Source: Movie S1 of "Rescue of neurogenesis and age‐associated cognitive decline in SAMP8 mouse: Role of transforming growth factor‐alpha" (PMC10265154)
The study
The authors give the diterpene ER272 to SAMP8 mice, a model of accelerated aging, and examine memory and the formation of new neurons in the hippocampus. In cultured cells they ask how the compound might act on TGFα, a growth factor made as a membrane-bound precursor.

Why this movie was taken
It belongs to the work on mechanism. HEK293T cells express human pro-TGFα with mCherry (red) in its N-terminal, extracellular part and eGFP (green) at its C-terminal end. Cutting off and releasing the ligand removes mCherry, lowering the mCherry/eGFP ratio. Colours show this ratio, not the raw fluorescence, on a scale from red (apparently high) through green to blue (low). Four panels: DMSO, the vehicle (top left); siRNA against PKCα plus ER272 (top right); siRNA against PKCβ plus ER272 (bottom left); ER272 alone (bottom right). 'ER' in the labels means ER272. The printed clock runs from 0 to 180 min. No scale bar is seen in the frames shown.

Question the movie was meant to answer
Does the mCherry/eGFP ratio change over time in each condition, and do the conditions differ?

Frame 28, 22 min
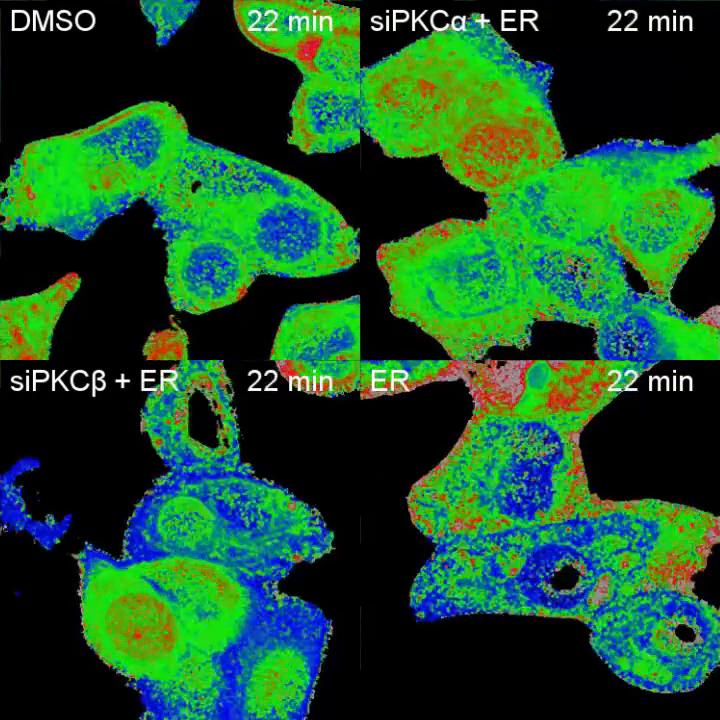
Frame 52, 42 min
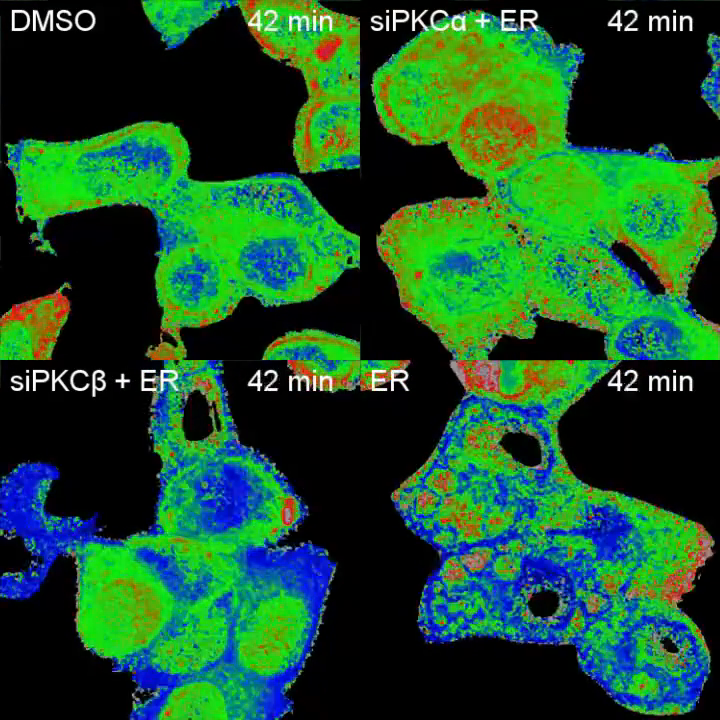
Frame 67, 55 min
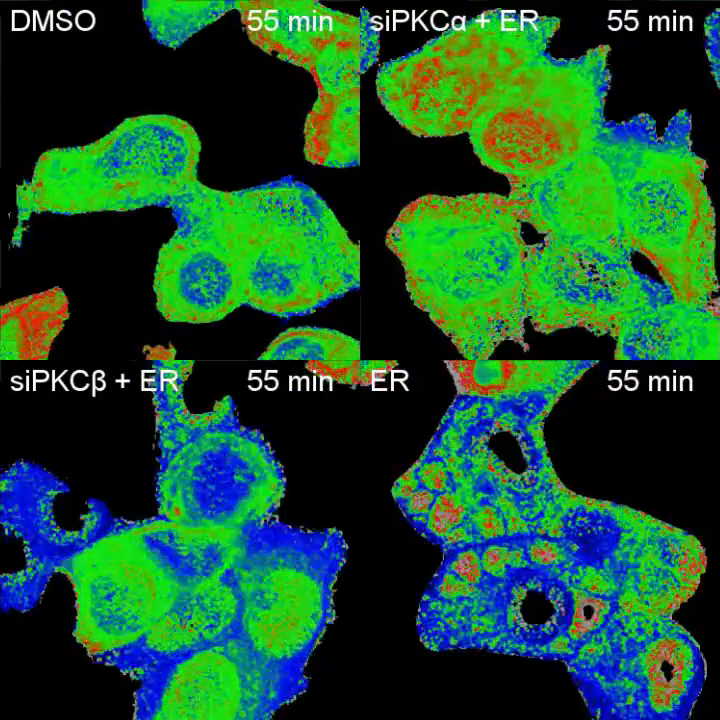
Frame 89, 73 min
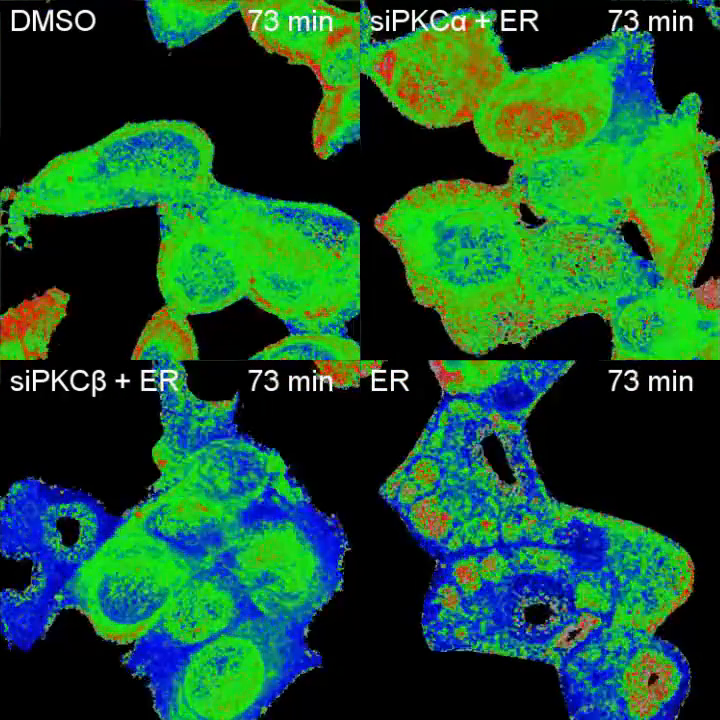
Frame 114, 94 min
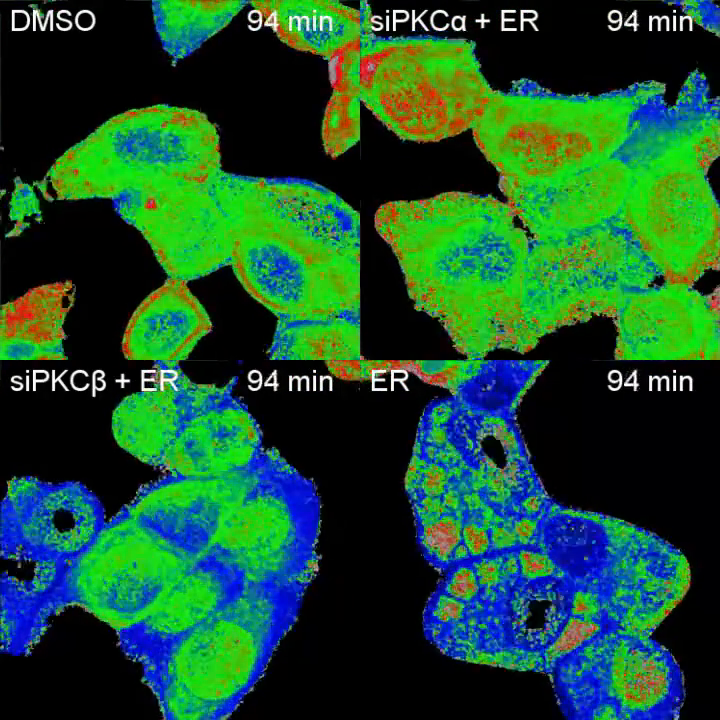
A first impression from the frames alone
High-ratio bodies line up along cell-cell contacts, facing each other across the border. Seen: the bodies are scattered at about 20-30 min. From about 45 min they form a row in the lower responder just beneath its border with the upper cell, with a facing group in the upper cell. The body beside the central nucleus lies at the contact with the lowest cell. The row lasts more than two hours, while comparable rows are not evident in the other conditions. The notes describe the bodies but not this arrangement. Inference: cells may take up intact pro-TGFα at contacts, pull in a neighbour's reporter, or direct large vacuoles to the junction. Packing of vacuoles around the nucleus could give the same pattern by chance.

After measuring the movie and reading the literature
Vacuole row beside one cell border, not paired
In one of two neighbouring cells given ER272, three or so vacuole-like bodies with a high reporter ratio stay in a row just inside the shared border for about two hours, but the neighbour's bodies do not pair with them and a body at another contact drifts away.

The strongest surviving claim concerns one cell. In 1 of 2 neighbouring ER272 cells tested, three vacuole-like bodies with a high displayed mCherry/eGFP ratio stay 11-22 px from the shared border from 50 min until at least 145 min, and two of them to the end. Isolated cells, many cells, vacuole markers and raw channels are needed to explain this, and the movie has none.

The bodies are real. One detector found 5-10 per sampled frame in the ER panel and 0-2 in each other panel, and most can be followed for long periods.

The row is closer to the border than chance. Automatically found bodies in the lower cell average 32-39 px from it against 68-78 px for random discs that avoid nuclei (p 0.005-0.010 in five frames), and moving the hand-drawn border by 4 px does not change this. Allowing for the side having been picked by eye, four of five frames still pass (p 0.005-0.04; the fifth is 0.109). Distance to the nucleus does not explain it. But five frames of one cell are not five cases.

Much of the original reading fails. Tracked bodies were already 8-34 px from the border at 15-32 min, so a scattered start is not seen. Upper-cell bodies are not opposite lower-cell ones (p 0.49-1.00), and the upper cell fails the scan in all five frames, although its mean distance to the border is mixed. The body at the contact with the lowest cell travels round the nucleus, from 14 to 52 px from that contact, and a fourth row member slides to a free edge. Contacts do not generally hold these bodies here.

The cause is inferred, not shown. ER272 is a 12-deoxyphorbol; a phorbol ester drives macropinocytosis and large vesicles in HeLa cells. With a sister neuregulin probe in PMA-treated HEK293T cells, mCherry-only dots were attributed to endocytosis and acid quenching of GFP. A high ratio here need not mean intact pro-TGFα, and at least one body was dim enough for its ratio to be unreliable.

Fig 6 of the source paper prints this field with bodies and row visible at 60 and 180 min; the text read and the plot treat only the mean ratio. The nearest paper, PMC4929465, has the kind of compartment but, in passages read, not the row.

Verdict: a long-lived row in one cell, probably incidental; facing and transfer unsupported; contact-directed positioning possible but unproven.

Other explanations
1. Contact-directed positioning or uptake. For: L1-L3 stay 11-22 px from the border while the cells move; bias survives the choice-of-side correction in 4 of 5 frames; PKC activators cause junction protein internalisation in epithelia. Against: 1 of 2 cells; the other contact's body leaves; L4 leaves for a free edge; upper cell fails the scan. About 25%.
2. Transfer of the neighbour's reporter. For: adjacency only. Against: no facing (p 0.49-1.00); in the frames inspected I saw no body cross; the cells in view all carry signal, so donor and acceptor cannot be separated. About 3%.
3. The remaining 7%: other causes, such as bodies held by an unseen organelle or a tilted cell shape out of plane.
Separate question, colour: dim lumens may inflate or add noise to the ratio. One body (contact with the lowest cell) had a below-threshold centre, display brightness 106-111 against 165 around it and higher local noise at frames 62-80; the other bodies differ little or mildly in brightness. This could change colour, not position; partly contributes, about 40%. 
Simple perinuclear packing: tested by excluding nuclei and comparing nuclear distance; does not predict the bias. The gap between nucleus and border is 25-47 px against a body diameter of about 24 px, so local crowding remains possible and is counted as incidental.

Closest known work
Nearest: PMC4929465 (opened at matching passages): mCherry/GFP NRG1 shedding probe, PMA-stimulated HEK293T cells; mCherry-only dots, replaced under bafilomycin by double-positive vacuoles with late-endosome/Rab7 markers. Same reporter logic, cell line and drug class; different ligand, and passages read describe dots, not large bodies in a row at a contact. What is left as new: the row beside one border, in one cell. 
PMC3978357 (opened at passages): TPA drives macropinocytosis and large perinuclear vesicles in HeLa cells; no contact arrangement in passages read. PMC10615368 (opened at passages): PMA and dextran macropinocytosis in 3T3 and SW480 cells; no row. PMC2685374 (opened at passages): PKC activators internalise junction proteins; epithelial cells, no such reporter. PMC8115324 (opened at passages): same lab, probe, drug and cells; the text read reports ratio and medium fluorescence; movies not viewable. PMC7176668 (opened at passages): same design with EOF2. Searches on vacuoles at contacts, trans-endocytosis and organelle polarity showed no paper on this row.

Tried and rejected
Facing pairs: none. Whole-cytoplasm and depth-matched nulls: lower cell passes for the shared border, upper cell mixed; all-contact clustering fades. Left-lobe null: row non-random, nuclear distance not the reason. Automatic bodies, shifted borders and a choice-of-side scan: lower cell passes 4 of 5 frames, upper 0 of 5; the frame-62 +4 px run merged cells and was discarded. Same detector in the other panels: no row. Dim-lumen check: strong for one body, mild for others; raw channels absent. Automatic tracks can switch between adjacent bodies (L1 and L4 share a position at frame 18), so distances used hand-checked positions.

